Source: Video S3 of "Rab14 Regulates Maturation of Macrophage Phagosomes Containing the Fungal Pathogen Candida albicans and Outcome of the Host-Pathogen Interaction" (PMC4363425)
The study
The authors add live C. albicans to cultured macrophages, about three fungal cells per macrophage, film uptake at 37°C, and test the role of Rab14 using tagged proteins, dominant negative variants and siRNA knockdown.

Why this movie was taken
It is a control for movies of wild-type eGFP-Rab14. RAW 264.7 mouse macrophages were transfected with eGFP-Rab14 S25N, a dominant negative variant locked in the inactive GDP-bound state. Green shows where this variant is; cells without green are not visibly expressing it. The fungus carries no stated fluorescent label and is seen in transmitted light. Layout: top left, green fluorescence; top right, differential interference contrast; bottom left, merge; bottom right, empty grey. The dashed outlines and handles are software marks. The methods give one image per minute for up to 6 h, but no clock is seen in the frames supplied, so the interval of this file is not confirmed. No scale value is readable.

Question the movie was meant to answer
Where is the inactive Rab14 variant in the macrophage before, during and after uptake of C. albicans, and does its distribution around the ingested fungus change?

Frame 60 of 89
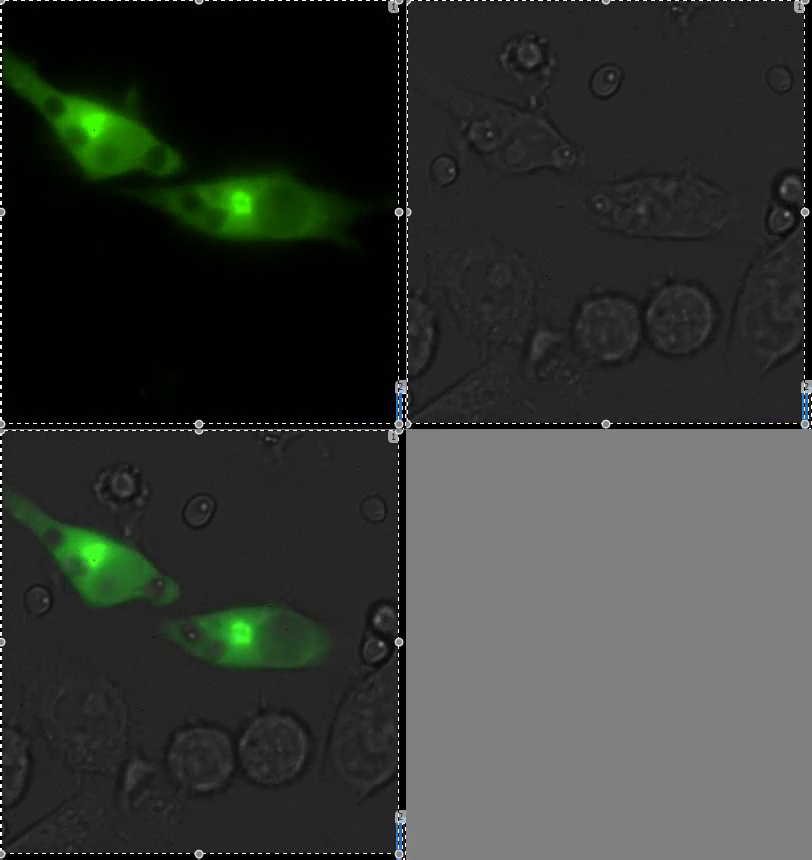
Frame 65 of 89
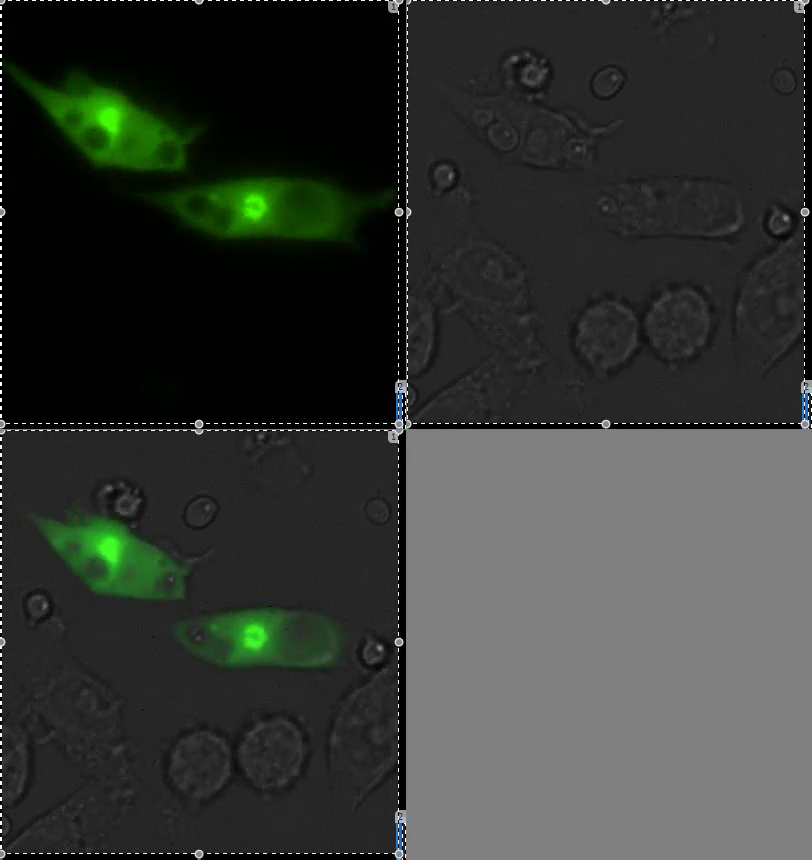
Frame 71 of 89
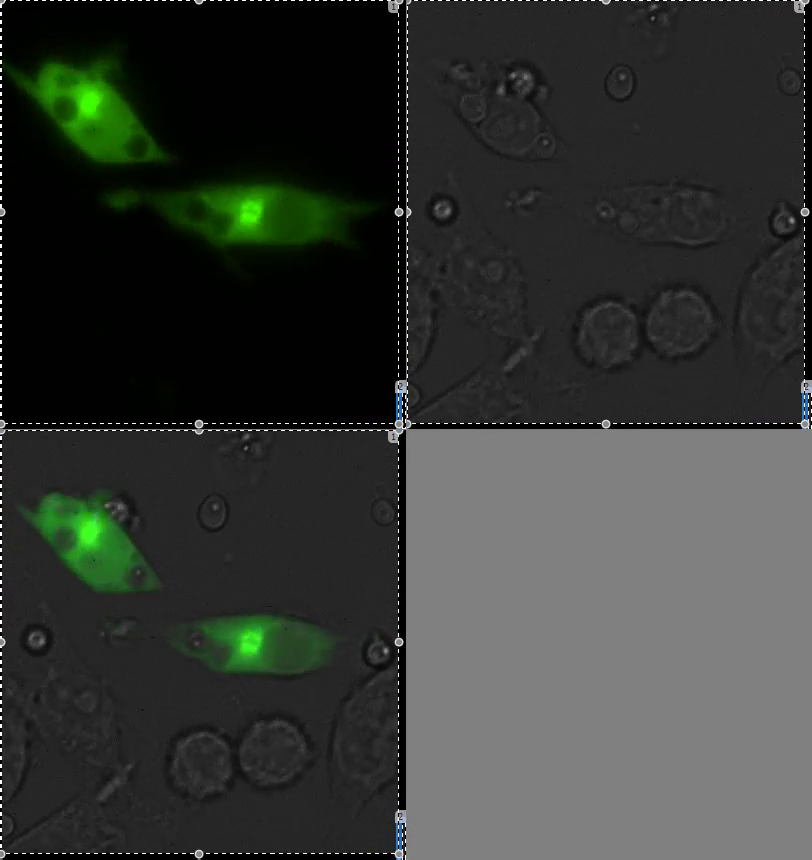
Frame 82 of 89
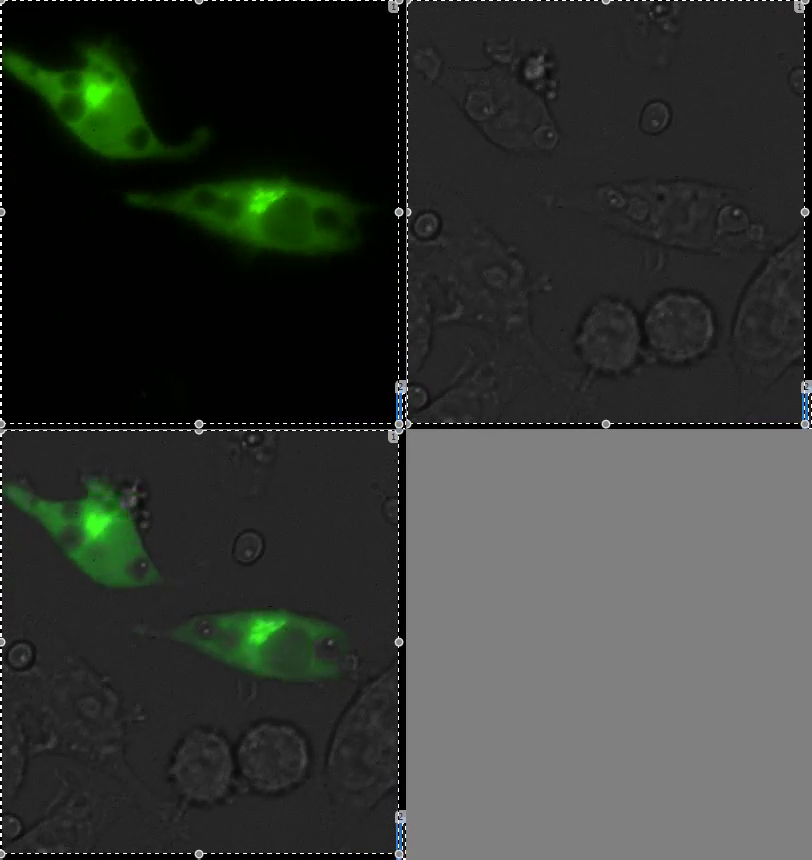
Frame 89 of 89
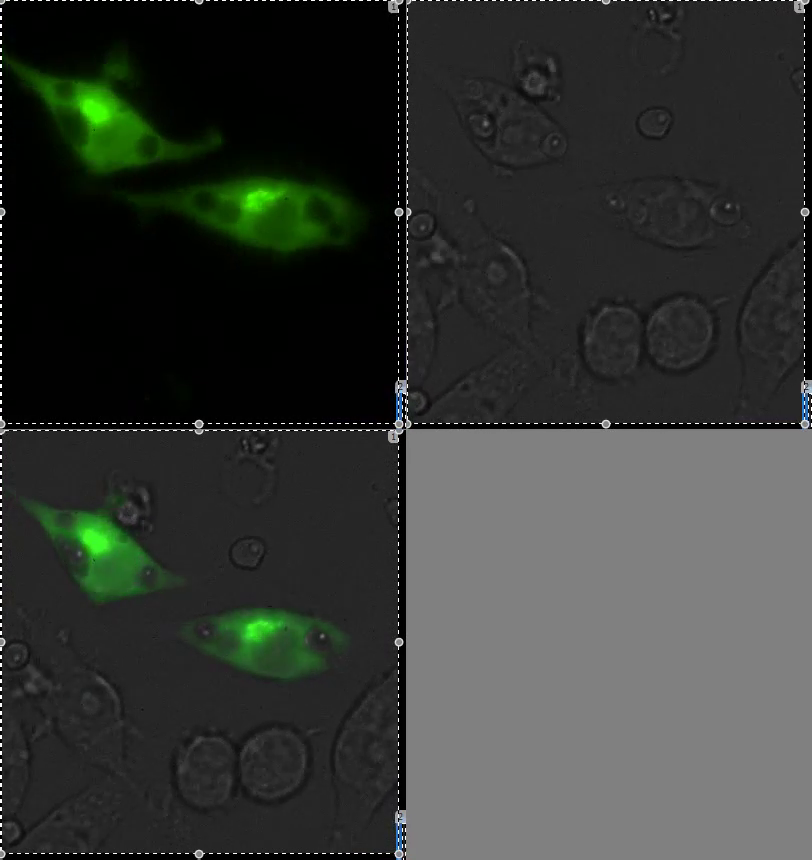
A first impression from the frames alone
The inactive-Rab14 pool changes from a compact ring to a streaked wedge as the cell wraps a yeast at its opposite end. Seen: the pool is a compact ring or lobed block at frames 60-73. By 76-78 it stretches, and by 81-89 it is an oblique streaked wedge along the nucleus, leaning toward the end where a yeast is being enclosed. Inference: Golgi or recycling membranes, perhaps with the centrosome, may reorient or unfold toward a new phagocytic site. They could also be squeezed by the nucleus as the cell narrows. The background asks only about the phagosome rim, so a response of the pool itself would be new here. The timing match is one event in one cell, and cell narrowing or a focus change could explain it.

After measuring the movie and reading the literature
Golgi-like patch flattens beside a shifted nucleus
In one macrophage, after a yeast entered at its far end, the bright Golgi-like patch of inactive Rab14 changed from a compact block to a slanted streak as the nucleus moved closer to it; the streak did not point at the yeast, and what caused the change was not tested.

What is missing comes first. The cause cannot be tested here: there is no Golgi, nuclear or centrosome marker, no z-stack, no S25N cell kept from yeast, and one clear event. Frame-to-frame changes in the patch's elongation do not follow changes in its distance or direction from the nucleus (rho 0.07 and 0.13). Nuclear fits in the second cell failed, so it adds no test of the mechanism.

The shape change itself is real in this one cell. From frames 60 to 74 the bright patch of inactive Rab14, probably Golgi by analogy with HeLa cells, is a compact block with aspect ratio 1.28±0.11. It tilts from 75-76 and from 81 lengthens to 1.67-1.89, beyond its earlier maximum of 1.49, with little change in area. Sharpness is stable.

The link to uptake is weak. It occurred in 1 of 3 uptakes by this cell; around the two earlier ones, at the other end, elongation stayed at 1.27-1.29 on average. The yeast touches at 76 and is inside by 79, so the tilt starts near contact but clear lengthening follows closure. The streak does not point at the yeast. Along the cell, the patch ends where it began relative to the older phagosome (54.3 and 54.2 px), after a brief forward move shared with the nucleus.

Meanwhile the nucleus ends about 15 px closer to the old phagosome and 11 px closer to the patch, and the body tilts about 10°. The patch's axis roughly follows the nuclear edge (rho 0.80; 0.49 after differencing), except at 76-79. Flattening beside a displaced nucleus is the leading account, at about 0.5, not a shown cause. The cell's area does not fall.

The second cell has a brief bar-shaped patch at frames 50-51 (1.78-1.95) near one uptake, and also moderate elongation at other times. The other three movies show wild-type Rab14 and cannot test this.

The source's Fig. 2 shows this same cell, with the patch slanted at 4-17 min, spread along and around the nucleus at 50 min and in spots at 86 min, without comment. Slow Golgi spreading, known along the nucleus during the cell cycle, is therefore a strong rival. Fig. S1 shows clumps of another inactive variant in fixed cells. Active turning toward the target, known for the microglial centrosome, is poorly supported. A real but single change, already visible in print.

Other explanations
(1) Slow Golgi spreading along the nucleus, from cell cycle or gradual break-up, about 0.25. For: Fig. 2 shows the same cell with the pool spread along and around the nucleus at 50 min and in separate spots at 86 min; Golgi extension along the nucleus in S/G2 is known; fits the null detrended test. Against: starts near yeast contact and nuclear shift, though one coincidence is weak evidence.
(2) Active reorientation of Golgi/centrosome toward the uptake, about 0.10. For: onset at contact; brief forward excursion at 76-79. Against: 1 of 3 uptakes in the cell; the nucleus moves forward at the same time and both return; the streak does not point at the yeast; elongation follows closure.
(3) Focus or rotation of the pool in z, about 0.10. For: single plane, so it cannot be excluded. Against: stable sharpness and pool area.
(4) Cell narrowing, below 0.05: projected area does not fall; width itself was not measured.

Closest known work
Nearest: PMC4363425 Fig. 2 (opened), the same cell and change, shown without comment. Left as new: only the measurement of one event.
PMC7290758 (opened at passages): Golgi goes from compact to extended along the nuclear envelope in S/G2. Same shape change; different cells and cause.
PMC9674339 (opened at passages): in zebrafish microglia the centrosome moves toward the target before successful branch-mediated engulfment, then returns. Differs: centrosome marker, many events, true alignment.
PMC2989924 (opened at passages): GFP-Rab14 S25N is trapped at the Golgi in HeLa cells; supports the pool's identity, no dynamics.
PMC6089528 (opened at passages): Golgi-associated PKC-epsilon is delivered to phagosomes; not shape.
PMC12058119 (not opened, seen): Golgi reorientation in migrating cells.

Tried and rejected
First pool measurement was cut off at y=200; replaced by a check. Watershed nuclear outlines leaked; replaced by circle fits from hand seeds. The mask tilt failed while the two cells were merged; replaced by the old phagosome-nucleus line. Angle correlation over 57-89 was -0.22, because axis angles wrap and the pool is nearly round before 66. Differenced aspect-ratio tests were null. Nuclear fits in the upper cell jumped between frames (radius 17-49 px) and missed the nucleus, so the nuclear account could not be tested there. Literature searches gave no direct match.

